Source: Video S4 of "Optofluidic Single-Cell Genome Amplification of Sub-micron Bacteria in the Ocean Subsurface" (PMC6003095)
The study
The authors inject concentrated Sargasso Sea plankton into a microfluidic chip, pick single very small cells by eye under an inverted microscope, move them with a 976 nm infrared laser trap into reaction chambers, and amplify and sequence their genomes.

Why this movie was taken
It records the cell sorted for the single-cell genome labelled Opi.OSU.00C, from seawater taken at 250 m depth, frozen, thawed and mixed with sorting buffer. The cells are wild and carry no stated stain or fluorescent marker. It is a single grayscale view, apparently transmitted light (the microscope has phase-contrast optics; the mode used here is not stated). The caption places the sorted cell at the centre of the frame. The paper does not name the other particles, the rings or the bright bands at the edges, and does not say whether the trap is on. No clock or scale bar is printed; frame interval and pixel size are not given.

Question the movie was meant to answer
What does the object chosen for sorting look like, and how does it behave compared with the other objects in view?

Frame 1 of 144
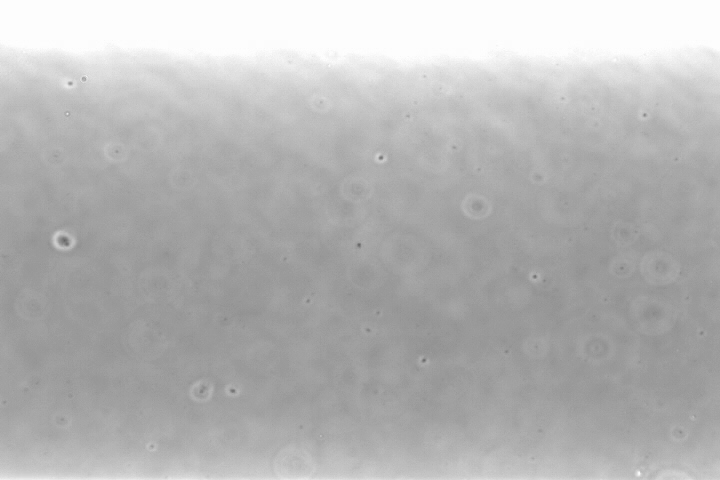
The system is a suspension of wild Sargasso Sea plankton from 250 m, frozen, thawed and held in buffer inside a microfluidic channel. In the dark ocean, sub-micron bacteria live freely suspended, taking up scarce dissolved organic matter across a large surface for their volume. Here they are removed from that setting, and freeze-thaw may have killed some or left their membranes leaky. Sorting needs intact DNA in a body that refracts light enough to be trapped, not a living cell. The label Opi probably stands for Opitutales, an order of Verrucomicrobia [PMC6920513], a phylum whose aquatic members include active degraders of storage polysaccharides such as laminarin [PMC3335022], but nothing in this image could reveal that.

The community is sparse and mixed, with most bodies well separated. The likely target, by the caption, is the small, compact, dark body at mid-channel, sharply focused, isolated and without the strong halo of some neighbours. A much larger haloed body upstream or downstream of it could be a bigger cell or an aggregate. Faint ringed objects are probably similar particles at other depths, so their ring widths do not give cell sizes.

One frame cannot separate cells from detritus, or show motility, drift or trapping. Comparing the central body's motion with its neighbours' should test whether it is held, stuck or free.

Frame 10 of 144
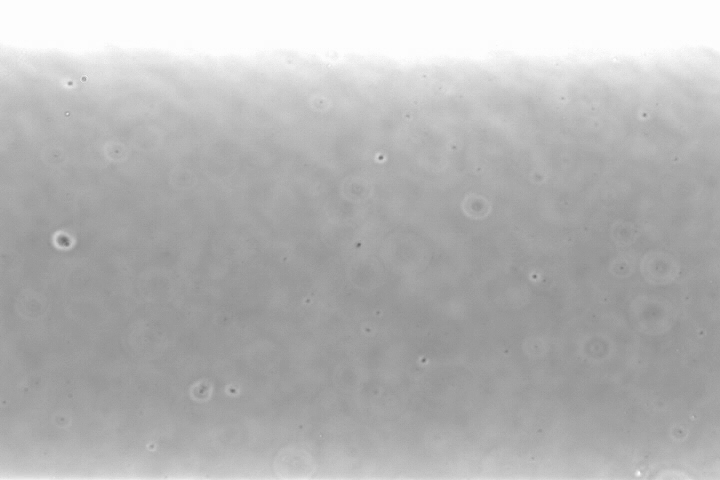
The central body is held in place but can still rock. Over five successive images its centre stays fixed to within a few per cent of its own width, while its dark, compact profile alternates between rounder and slightly slanted views. A free sub-micron cell in water should jitter by about a micrometre within a second or so, so unless the images are very closely spaced something is holding it. Adhesion by one point or the laser trap could both do this. A soft patch of extra brightness centred on the body, reaching a few body lengths around it, might be stray trap light. In other work, a single stationary trap turns rod-shaped bacteria along the optical axis [PMC6911073], so this round spot could be a rod seen nearly end-on.

The large haloed body, its compact neighbours and the ringed particles also keep their positions, so there is no detectable bulk flow and no swimming among them. Adhesion to the channel surfaces is the simplest explanation, though some fixed rings could be dirt in the optical path. My opening description of a suspension was therefore too broad. None of this shows whether any cell is alive.

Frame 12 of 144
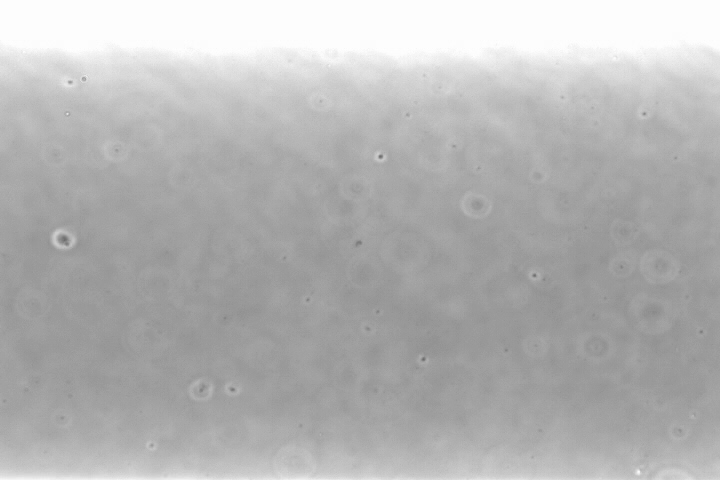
The laser trap has probably just released the cell. The soft patch of brightness centred on the body loses most of its strength in a single step, and in the same step the compact dark spot opens into a paler, broader crescent. A bacterium cannot reshape its wall this fast, so a curved rod that had been held nearly end-on has most simply begun to turn side-on. The loss of brightness is concentrated around this body and toward one channel edge, so a general change of the lamp is unlikely, although the paper does not say when the laser was on. A second particle hidden behind or below the body while it was held could add to the broader outline.

The haloed neighbours keep their outlines, so refocusing does not explain the change. The other particles, most ringed ones included, share a very slight shift, while two sharp specks near the channel edge do not. That suggests the chip moved a little, and that most rings are particles in the chip rather than dirt in the optics, as I had allowed. Relative to those particles the body has hardly moved yet, and nothing here requires flagella or metabolism.

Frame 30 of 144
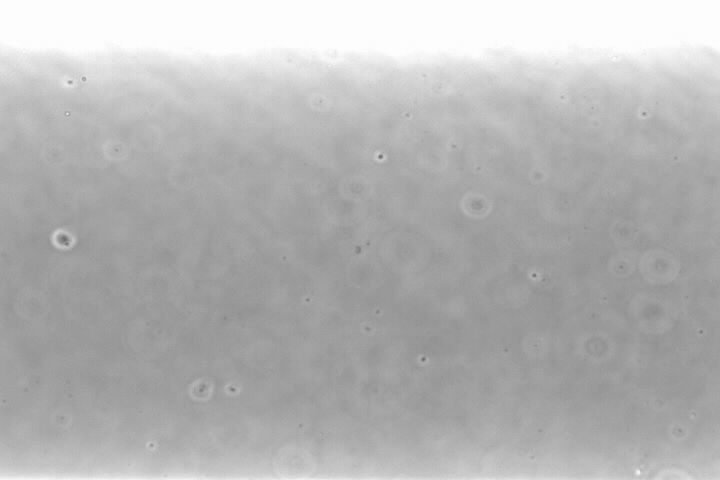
The central body is now moving as a small free particle. It was held still in the first images; since then each new image shows it displaced by a sizeable fraction of its length, about ten times its earlier jitter. It ends most of a body length toward the lower channel wall. Its haloed and ringed neighbours stay put, so flow or stage movement is an unlikely cause, and this behaviour fits a trap that has let go.

The rod's own curve is resolved: the crescent returns in several orientations, including when nothing overlaps it, which supports one rigid, curved cell tumbling thermally. Beside it is a second, smaller speck. This first separates from the rod by about a body length, comes back until the two merge into a V-shaped or slanted profile, and is apart again by this frame. It came into view right beside the rod soon after the release, so the trap may have been holding both. It could be a smaller cell, vesicle or detritus, diffusing independently or joined by an unresolved thread; these few images cannot decide.

The irregular wandering fits Brownian motion and argues against rigid adhesion or a tight, stationary trap. Nothing here requires swimming.

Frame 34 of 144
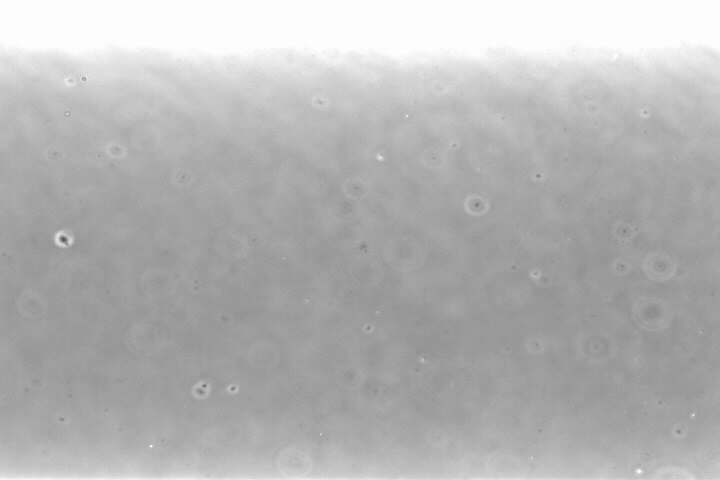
The focal plane is moving through the channel's depth, so most changes here reveal where particles lie rather than anything cells did. Several stationary bodies that were compact and dark now appear as bright points, while others sharpen from rings into dark cores. This supports the idea that rings are mostly similar small particles at other depths. The large haloed body has not shrunk; its smaller outline is defocus, and a fragment or second cell attached at its edge, faintly visible before, now stands out as a short tail. One ringed neighbour resolves into two dark parts, perhaps paired cells or an aggregate. The two unchanging specks near the channel edge are probably dirt in the optics.

Meanwhile the small speck passes from one side of the central rod to the other and comes close against it, so together they look like a paler, lobed patch. The rod itself shifts by about half its length along the channel and slightly back toward the broad bright edge. Some of the shape change may be focus, but the speck's change of side is not, and it argues against the two forming one rigid body. Unlike many fixed neighbours, the rod stays dark, so it probably lies at a different depth from them.

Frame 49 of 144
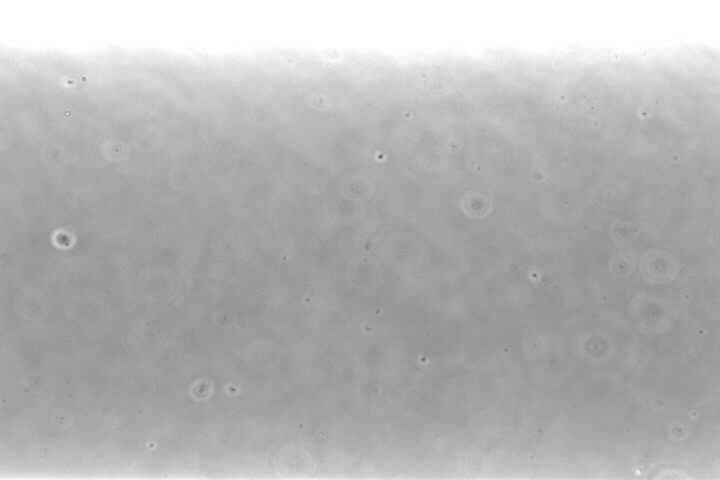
The central rod is still wandering by about its own length, first one way along the channel and then back past its starting point, while its neighbours hold position. This reversal favours Brownian motion over flow or directed swimming.

The smaller speck stays visible almost throughout, and it moves on its own path: it leaves the rod's side, drifts out to about two body lengths and remains clearly apart at the end. A pair that separates this far and changes its mutual direction is not tightly joined, so an undivided dividing cell is unlikely. A long, flexible thread remains possible. With the speck well clear, the rod still turns from a lobed patch into a pale, narrow, slightly curved streak, so its shape changes belong to its own tumbling, with some help from late refocusing.

Most particles stay immobile while the focus holds, then refocusing sorts them into two sets: several bright points turn into compact dark bodies, as the large haloed body and many ringed ones blur or broaden. The populations therefore lie at different depths. Their fixed positions suggest adhesion, perhaps to the channel's floor and ceiling, and none of these reversals in contrast signals a change in the cells themselves.

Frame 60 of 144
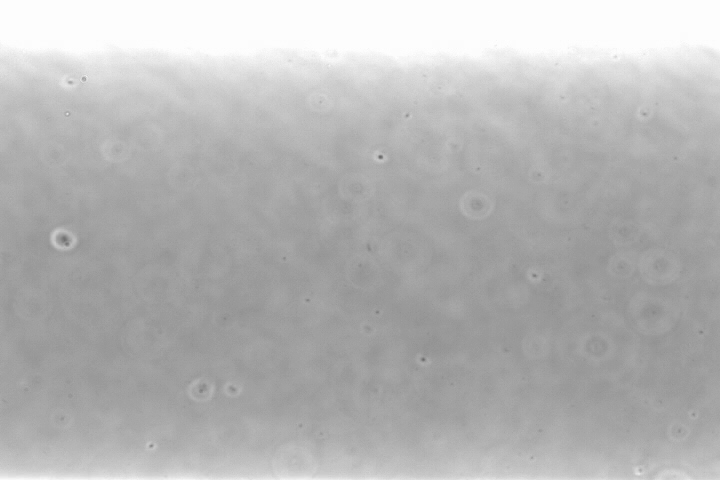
The central body is still tumbling and jiggling thermally as one elongated particle. Its pale, narrow streak gathers into a compact dark spot, spreads out roughly along the channel, then becomes a thin slanted streak. A short rod would do this as it turns between nearly end-on, when more of its material lines up along the light path, and side-on. The smaller speck is resolved well clear of it, more than a body length away for most of the interval and about two by the end, so overlap cannot be producing these shapes. That secures the single-rod reading for the main body, and its changing distance from the speck shows again that the two are not rigidly joined.

The rod's centre wanders less than before, by about half a body length, and comes back, with no sustained swimming. A short quiet spell like this is expected by chance in Brownian motion and does not need a tether or trap.

The other bodies stay in place, consistent with adhesion. Slight further refocusing broadens several rings and dulls some specks, but the central body's latest changes in orientation exceed that drift.

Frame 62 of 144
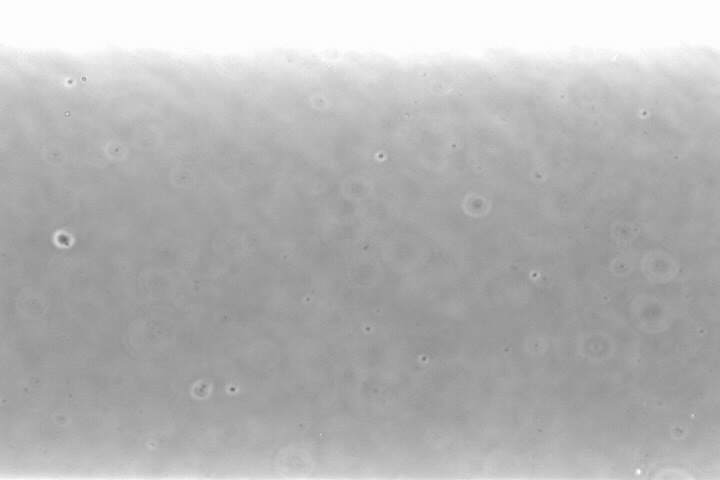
The central body is still moving as a small thermally agitated particle: its thin slanted profile contracts into a compact dark spot and its centre shifts by nearly half a body length along the channel, while neighbours keep their positions. A short rod turning toward end-on would look like this, but the focal plane moves at the same time, so this single shape change is weaker evidence for rotation than the displacement is for free motion. The smaller speck, about two body lengths away just before, drops from view as the focus changes, so it probably lies at a somewhat different depth from the rod rather than having left.

The refocusing again separates the particles by depth: several ringed bodies gather into dark cores, while others, mostly toward the channel edges, fade or turn into bright points. The large haloed body keeps its attached speck on the same side, so it is neither drifting nor visibly rotating, which fits firm adhesion. No particle here shows directed swimming.

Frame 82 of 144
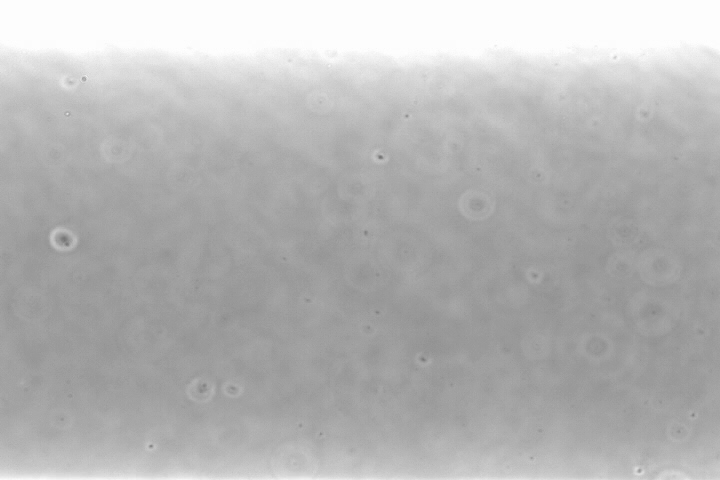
The central rod has diffused farther than in any earlier interval. It ends about two or three of its own widths nearer the broad bright channel edge, opposite to the excursion seen by frame 30, while its neighbours hold position. It first stays near its starting place as a pale, slightly curved streak turning in place, then gathers into a compact dark spot and moves in several separate steps. Most of that shift falls before or after the refocusing, and the body is visible at each step, so this is one particle moving rather than a second one coming into focus.

The smaller speck returns to view on the opposite side and moves away, until the two are about five body lengths apart. Such opposite excursions weaken both a short thread between them and a shared, stationary trap, and favour two independent particles in Brownian motion.

The refocusing reverses the previous one: bright points near the channel edges become dark bodies again, while several compact ones broaden into rings. The same particles switching together supports two fixed depth layers. The large haloed body keeps its attached speck on the same side, consistent with adhesion.

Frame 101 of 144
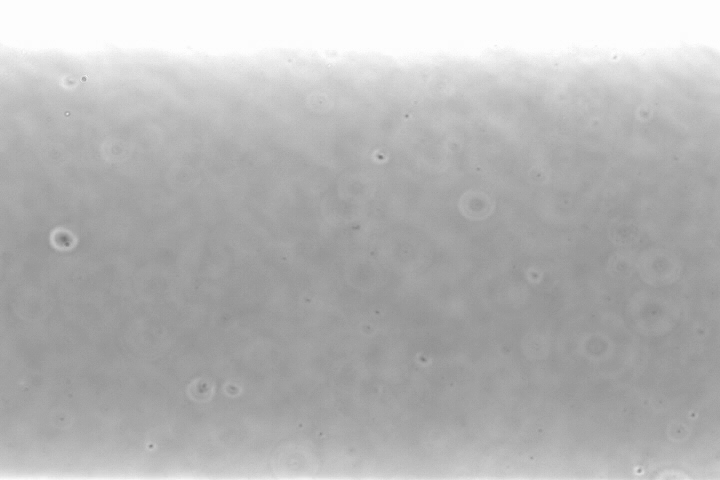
The central body is tumbling freely as a short rod, and this sequence is especially clear because its fixed neighbours keep their focus and the smaller speck is far away. From a compact dark spot it lengthens into a slanted rod, briefly looks curved, tilts the other way and ends lying along the channel with one end darker. Thermal rotation of one rigid, slightly bent cell explains this sequence without growth or bending. The darker end could reflect tilt through the focal plane or uneven cell contents.

Its centre barely moves at first, then shifts, reaching about one body length from its starting point. This fits Brownian motion, and such varied orientations argue against a trap holding its axis.

The speck moves about twice as far, toward the broad bright channel edge, and so closes part of the gap, to roughly three or four body lengths. Smaller particles diffuse faster, but its fairly consistent direction over this interval leaves slow swimming or weak local flow possible. The haloed bodies remain fixed, consistent with adhesion.

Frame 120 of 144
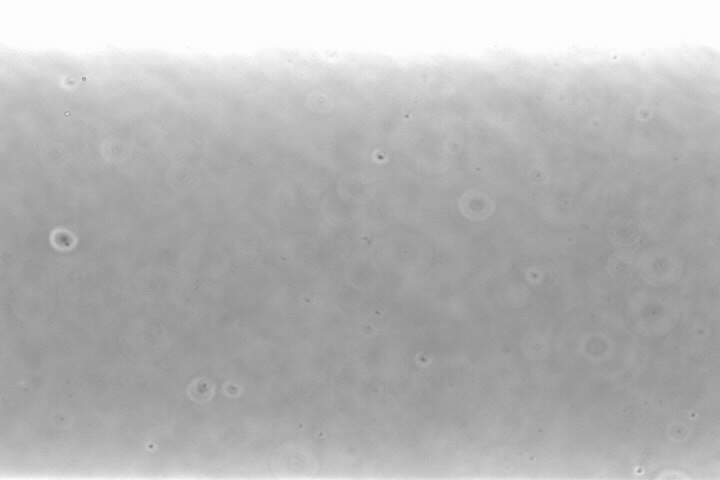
The central body and the separate smaller speck have drifted together, probably by Brownian motion. They start several body lengths apart. The body shifts in uneven steps, with a pause midway, away from the broad bright channel edge, reversing its earlier excursion. The speck lingers, then closes most of its share of the gap late. By this frame the two make a tight two-part profile, while the attached neighbours keep their positions and focus, so neither bulk flow nor refocusing explains the approach.

Their paths show no shared steps, so a chance approach needs no thread: independent particles can pass close enough to look like one two-lobed object. The body also fades, briefly shows its curved outline and darkens again on the way, as a rod tilting or shifting in depth would. The two may only overlap in projection, or may have touched; staying together would favour sticking. For sorting this matters, because a trap could capture both, and DNA in the speck would contaminate a single-cell genome.

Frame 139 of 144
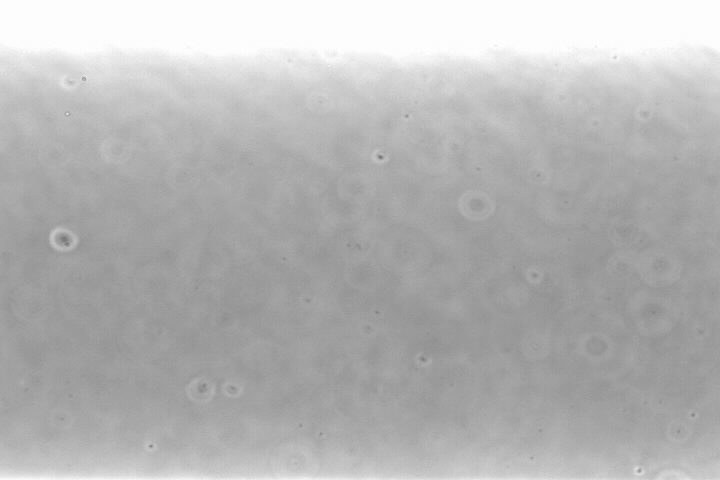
The rod and the smaller speck have not stuck together. Their tight two-part profile opens into two dark spots; the rod then fades for a while, as if it had drifted or tilted out of focus, and the compact speck is the clearer of the two. The gap widens to nearly two body lengths and narrows to about one by this frame. Such a changing gap rules out a tightly joined pair, such as an undivided dividing cell, and shows that their close encounter was a pass rather than sticking.

The rod shifts by about a body length along the channel and, in a late step, away from the broad bright edge, while the speck goes about twice as far along the channel. Attached neighbours keep their positions and focus. That the net moves share a direction here is weak evidence for a thread, because the individual steps differ and two independent Brownian particles will often do this. Identity was briefly uncertain while the rod was faint, but the elongated, curved spot that re-emerges is probably the original body, and the round one the speck. No sustained swimming appears.

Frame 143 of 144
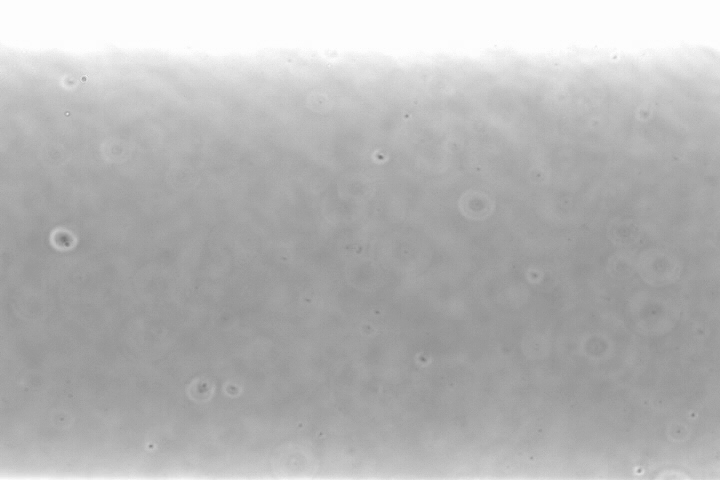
The larger of the two central spots is still tumbling: its slanted profile turns nearly upright, then looks curved or comma-shaped, while its centre moves by less than half its length. Thermal rotation of a short rod would do this. The crescent matches the outline seen after frame 10, which supports both a slightly bent cell and this spot being the original body, though at this resolution tilt could add to the curve.

The smaller, fainter speck stays alongside, with the gap slightly wider and no merging. Such a short interval cannot separate chance proximity from a flexible thread. The haloed neighbours keep their positions, consistent with adhesion.

Overall, the movie fits a small curved rod that was first held still, probably by the trap, then released into Brownian motion among attached particles. The soft brightness around it never returned, so there is no sign of recapture. No sustained swimming appears, and whether the cell is alive remains unknown.

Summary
The system is a sparse mix of wild, freeze-thawed ocean plankton in a microfluidic channel, where a laser trap, thermal motion and surface attachment set what moves. No clock is shown, so times are frame numbers. Most particles, including the large haloed body, keep their positions throughout apart from one slight shared shift, which fits adhesion. Refocusing near frames 34, 49, 62 and 82 switches groups of them together, suggesting at least two depth layers.

The central body is first held still as a compact dark spot (frames 1–10), inside a soft patch of brightness. At frame 12 that patch fades in one step, the spot opens into a crescent, and the body begins to wander: probably the trap releasing it. A smaller speck soon separates from its side (frame 17), moves up to about five body lengths away (frame 82), returns to meet the rod (frame 120), separates (frame 139) and lies beside it at the end (frame 143). The rod shifts toward the broad bright edge by frame 82, tumbles clearly around frame 101, then comes back. Brownian motion of two small particles explains this. I saw no growth, division or sustained swimming.

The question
The movie answers this fairly well. The target is a tiny, dark, weakly haloed body, much smaller than the large haloed one, and probably a short, slightly curved rod. Frame 1 shows its compact, perhaps end-on view; frames 12, 30 and 99–101 its side views. Held in the trap, its centre jitters by only a few per cent of its width; after release its steps are over ten times larger. Successive steps show no persistent direction, and its spread grows roughly in proportion to elapsed images over most of the range, as free diffusion predicts. It ends within a body length of where it began, which is unusual but not inconsistent with chance.

The trap is inferred, because the paper does not say when the laser was on. Companion Videos S1 and S2 support it: there too a still cell starts to move as the local brightness drops. The rod can be followed almost throughout, weakest when it is faint after frame 120. True size, viability and taxonomy cannot be read here.

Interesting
1. The rod and the speck are the only clearly mobile particles in view, and the speck appears at the rod's side just after the apparent release. The trap may have been holding both. Their steps are uncorrelated and the speck's mean squared step is about twice the rod's, so a link is unlikely, and a smaller particle is probable: a cell, vesicle or detritus. Co-capture is a guess. A DNA stain and checks for foreign sequences in the genome would test it, since a passenger's DNA would contaminate a single-cell genome.

2. The rod stays mobile while most particles are fixed. Its surface may resist sticking, the trap may have held it clear of the walls, or it may have been chosen because it moved; the captions of the companion movies identify sorted cells by their Brownian motion. The contrast is clear; its cause is a guess. Comparing coated with uncoated channels would help. If mobile cells are favoured, sticky taxa could be missed.

3. The crescent outline recurs (frames 12, 17, 30, 88, 107, 143), also with the speck well clear, so a bent cell is likely. My confidence is moderate, since tilt could mimic some views. Electron microscopy of cells identified by a lineage-specific FISH probe would test it.

